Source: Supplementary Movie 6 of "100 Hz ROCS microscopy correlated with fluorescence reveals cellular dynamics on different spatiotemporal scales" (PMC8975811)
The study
The authors develop rotating coherent scattering (ROCS) microscopy, a label-free laser method that sums back-scattered light from all azimuthal illumination directions within 10 ms (about 160 nm resolution), and test it on several kinds of living cells.

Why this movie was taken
Two adjacent living MK6 macrophages (Lifeact-GFP labelled) were imaged in total internal reflection mode, so mainly the cortex near the coverslip is lit. This appears to be the magnified region (ROI 2, about 3 × 4 µm) where the two cells meet and where the paper places cell protrusions; that it is not the neighbouring cortex region (ROI 3) is not fully certain. Single panel, no drug treatment mentioned. Colour is false-colour scattering intensity (dark low, yellow-white high), not a specific marker; the meaning of the blue pixels is not stated. Recorded at 100 Hz, 10 ms per image; the file has 116 frames and its clock runs from 0.00 to 48.00 s, so about 0.4 s per frame. Scale bar 1 µm.

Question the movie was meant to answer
Do the structures in the contact region between the two cells change over time, and if so, how and where?

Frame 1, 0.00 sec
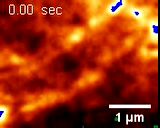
Two macrophages reach toward each other here across a narrow gap. In the authors' overview of the same pair, this region (ROI 2) lies where thin processes span between the cell bodies: one bright cell margin lies at one side, the other cell lies beyond the opposite corner, and the dark area beneath is the cell-free gap. In macrophages generally, Arp2/3-driven branching pushes out ruffles, formin-type elongation supports finger-like filopodia, and myosin II with retrograde flow pulls the network back, while membrane and cortex also jitter thermally. The experiment asks whether structures in this contact zone stay put, slide, extend or dissolve over 48 s, with 10 ms exposures short enough to limit motion blur.

At the start, the zone already holds an organised set of elongated structures. Two roughly parallel, beaded strands, each about 0.3 µm wide and about 1 µm apart, run obliquely across the region; the longer spans about 3 µm. Both approach a strongly scattering area at one corner, probably the margin of the nearer cell, while the outer end of the lower strand comes close to a second intense patch at the opposite corner. The strands' width and alignment suit protrusions or actin bundles, but scattering reports refractive-index change, so it cannot identify actin or say which cell owns each strand. The dark patches between the strands, about 0.4 µm across, are places where the refractive index hardly changes (PMC4964612), such as sparse cortex, lifted membrane or medium. One frame cannot show whether anything is moving.

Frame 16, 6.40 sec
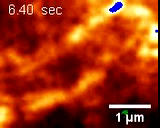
The contact zone keeps its architecture over these 6.4 s while the material along it fluctuates. Both strands hold their course, and the main scattering bead on the upper one shifts by less than about 0.1 µm. Retrograde actin flow at the tens of nanometres per second often reported at cell edges would carry beads roughly 0.1–0.5 µm in this time, so these strands are probably held by adhesion, crosslinking or the neighbouring cell.

The middle segment of the lower strand is livelier: it gathers into a compact, wedge-like mass around 2 s, scatters most strongly near 4 s, then spreads into a more even rod by 5–6 s. This rise and fall argues against steady polymerisation; a bending or height-fluctuating membrane and filament bundle is more likely, since nanometre height changes alter scattering in evanescent light. Toward the far end of the upper strand, a faint oblique link becomes clearer as a nearby bright spot weakens, possibly a thin process settling closer to the glass; whether it lasts is still open.

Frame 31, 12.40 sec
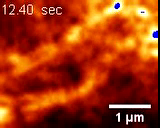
The lower strand remodels at its inner end while the rest of the contact zone stays anchored. Until about 8.4 s this segment is a straight rod; from about 9 s it thins and steepens, and by 11.6–12.4 s it ends in a curved main arm with a fainter prong beside it. The brightest part of the tip moves sideways by roughly 0.2 µm over 3–4 s, while its base still joins the neighbouring segment in one continuous arc. A bundle or membrane fold pivoting about a held base would do this, with myosin pulling or the neighbouring membrane pushing on the free end. The fork may be a bundle splaying, or one of two overlapping processes lifting from the glass; scattering cannot separate these.

The oblique link at the far end of the upper strand has lasted and strengthened, joined by a patch nearer the main bead, so it was not a passing flicker. The bead itself drifts only about 0.06 µm, again favouring restraint over steady retrograde flow.

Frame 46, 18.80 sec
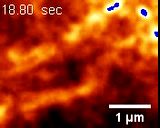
The inner arm of the lower strand partly swings back, so the bend of the previous interval looks reversible rather than a lasting change in shape. The arm still curves steeply until about 13 s, then its outer part dims and the scattering gathers nearer the held base. By 17.6 s the arm lies almost in line with the strand as a short rod, and at 18.8 s a weak steep arm is visible again. The base barely moves, which fits a flexible bundle or membrane fold hinged at an attachment, with its free end bending and changing height above the glass. Myosin pulls or pushes from the neighbour could drive this, but so could thermal motion. Net growth or retraction is not needed.

On the upper strand, a second bead strengthens from about 16.8 s between the main bead and the strongly scattering corner, and persists. Material may have gathered there or settled closer to the glass. The main bead shifts only about 0.05 µm, and the oblique link remains, so the anchored layout holds.

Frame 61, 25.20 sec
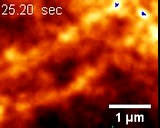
The inner arm of the lower strand swings toward the upper strand again, in a second bend on the same side as the first. By 20.0 s the arm scatters strongly and reaches further inward; it steepens by 21.6 s, holds that shape until about 24 s, then by 25.2 s is a thinner, straighter, two-beaded arm. Its tip shifts sideways by roughly 0.3 µm in 5 s, while its brightest inner mass also moves about 0.2 µm. The arm is therefore not pivoting about a fully fixed hinge, as I suggested earlier; the bend itself can shift outward along a flexible bundle or fold. Repeated bending to one side hints at a recurring pull or push, though thermal fluctuation under bias could do the same.

The same strand is losing its outer end. Its outermost part now scatters roughly a quarter to a third less than at the start, and the intense patch near its outer end has dropped to about half. The field as a whole neither dims nor drifts, so the change is local: this end is probably lifting, thinning or withdrawing.

The upper strand also loosens slightly: its main bead, steady until about 24 s, shifts about 0.1 µm outward, away from the strongly scattering corner, and the patch beside it dims. Slipping of a restraint or a height change could explain this.

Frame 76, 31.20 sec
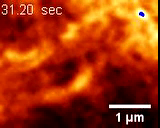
The far end of the upper strand consolidates while the inner arm of the lower strand keeps flexing in place. From about 27 s the oblique link and its neighbouring bright spot merge into a shallow arc, and by 31.2 s a second, roughly parallel band runs beside it. Separate processes or membrane folds may be settling together near the glass, or actin crosslinking may be bundling them; scattering cannot tell which.

The two-beaded inner arm curves into a smooth hook by 28.4 s, straightens around 30 s, then thickens into a compact rod. Its brightest mass stays within about 0.1 µm, so this third bend again needs no net growth. Farther out on the same strand, a bead fades by about 27–28 s while the segment between it and the arm scatters more strongly. Material may have moved inward, but no bead is seen travelling, so height changes are equally plausible.

The main upper bead elongates and does not drift farther outward, which weakens my earlier suggestion of a slipping restraint.

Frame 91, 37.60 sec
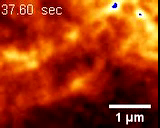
The upper strand loses its continuity on the side of the strongly scattering corner, leaving its main bead isolated. Between about 31 and 34 s the segment joining bead and corner loses roughly a quarter of its scattering, the second bead within it disappears, and neither recovers by 37.6 s. The general scattering level holds, so this link has probably lifted from the glass, thinned or let go; scattering cannot separate these. The main bead drifts about 0.1 µm outward until 35.2 s, then moves about 0.15 µm back toward the corner by 37.6 s, so it is only loosely held.

The lower strand thins along its middle while its anchored position largely holds. The inner arm shortens and flattens by about 33 s, then lines up with the middle segment as one nearly straight strand until about 36 s. By 37.6 s that middle segment scatters about a fifth less, so the remaining mass stands out as a compact bead, with a thin inner arm still visible beyond it. The bead lies about 0.1 µm from the rod's earlier brightest point, so wholesale retraction is unlikely; height change or local loss of material both remain possible.

At the far end of the upper strand, the lower of the two parallel bands gains a bright end from about 33 s. The arc above it remains, but its rise toward the main bead fades. In the strongly scattering area, a spot that was among the most intense until about 27 s flares again in the single image at 37.6 s.

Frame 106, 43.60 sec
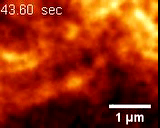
The lower strand flickers but does not rebuild. At 38.4 s its middle segment, bead and inner arm, which extends roughly 0.8 µm beyond the bead, briefly look continuous. That brightening of the middle segment lasts one image, and by 38.8 s it is back at the reduced level, where it stays. The thin inner arm was never lost, so this was not disassembly and regrowth. The arm stays steep and gradually fades, to about two thirds of its earlier scattering by 43 s.

The bead fluctuates most. Against a declining baseline it flares at 40.4 s, far more strongly at 42.4 s, when it looks like a short rod, and again at 43.6 s. The two stronger flares are a single image long, rising and falling within one 0.4 s step on each side. The bead ends within about 0.1 µm of where it began. Rapid height changes around a restrained site would do this, as would interference between closely spaced scatterers or a small body passing by. Macrophage filopodia can swing by several degrees within 64 ms (PMC4964612), so these images probably undersample the motion.

In the strongly scattering area the flare is gone by 38.0 s, while a nearby elongated band persists, perhaps a denser cortical fold. The upper strand's main bead stays isolated and dims slightly, and the two bands at its far end remain in place.

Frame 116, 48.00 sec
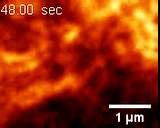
The lower strand gathers scattering at its outer side while its inner side fades. The thin inner arm keeps its steep path but weakens further. The outermost segment scatters about 15% more by 48.0 s, and the once-compact bead is dimmer and merged with it in a rod about 1.4 µm long. The bead's centre moves only about 0.1 µm, so a flexible bundle or fold settling closer to the glass is likelier than growth, although material redistributing along it is possible.

At the far end of the upper strand, the two parallel bands are divided more sharply from about 45 s. They may be separate folds or filaments drawing apart sideways or in height. The main upper bead brightens, turns oblique and shifts about 0.1 µm outward, still without a clear link to the corner, while the band in the strongly scattering area breaks into beads.

Over 48 s, then, the contact zone keeps its general layout, its parts bend and flicker within seconds, and its links weaken more slowly: the upper strand's link to the corner, the inner arm's approach to it, and the intense patch by the lower strand's outer end all fade without full recovery. Scattering alone cannot say whether myosin, the neighbouring cell or thermal motion drives this.

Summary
Two macrophages meet across a narrow gap spanned by thin processes. In such cells an actin cortex under the membrane is built by polymerisation, pulled by myosin and jostled thermally. Two beaded strands, probably protrusions or folds, keep roughly the same course for 48 s, but change on two time scales. Within seconds, the lower strand's inner arm bends and partly recovers (9–19 s), bends again (20–25 s) and hooks (about 28 s), and its bead flares in single images (42.4 s). More slowly, links weaken: the intense patch by the lower strand's outer end falls to about half by 22–25 s and a quarter by 37 s, and the upper strand's link to the strongly scattering corner drops at 31–34 s.

The full sequence qualifies my "anchored" reading. The upper bead stays within about 0.25 µm, but the lower strand's brightest mass ends about 0.4 µm outward, roughly 9 nm/s. Part of that is brightness passing to a neighbouring segment near 9 s. Slow flow is possible, but it would be well below the 140 nm/s retrograde flow measured in fibroblast lamellipodia (PMC7296148).

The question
The movie answers partly. Structures clearly change, by bending, flickering, fading and slow displacement. The lower strand changes most: rod at 0 s, curved and forked at 12.4 s, two-beaded at 25.2 s, thinned around a bead at 37.6 s, outer rod at 48.0 s. The upper strand's far end forms two bands by about 31–34 s that persist to the end, and its main bead becomes isolated from about 34 s. The movie does not establish the mechanism, which cell owns each strand, whether they are actin, or whether any signal passes between the cells. Evanescent scattering mixes height with lateral movement, and images 0.4 s apart miss faster motion.

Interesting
1. The contact appears to be loosening. The outer patch, the outer part of the lower strand and the links to the corner fade while the field as a whole neither dims nor drifts, and the dark gap beneath the lower strand widens. Confidence is moderate for the loss, low for cause: detachment, lifting and thinning look alike. Record longer with a membrane dye in each cell, adhesion markers and focus lock.

2. The lower strand's bead flares by over 40% for one image at 42.4 s, and its middle segment for one image at 38.4 s. Confidence in the flicker is high; height change, interference or a passing particle could cause it. Analyse the full 100 Hz data to time it, and vary penetration depth alongside Lifeact-GFP.

3. The arm bends repeatedly to the same side over about 5–10 s. Macrophage filopodia elsewhere sweep periodically at about 0.2 Hz, and filopodial motion can come from twisting of the actin core and depend on myosin V rather than myosin II (PMC8960877). Confidence that this applies here is low. Track the arm at 100 Hz, and compare myosin II inhibition with myosin V depletion.

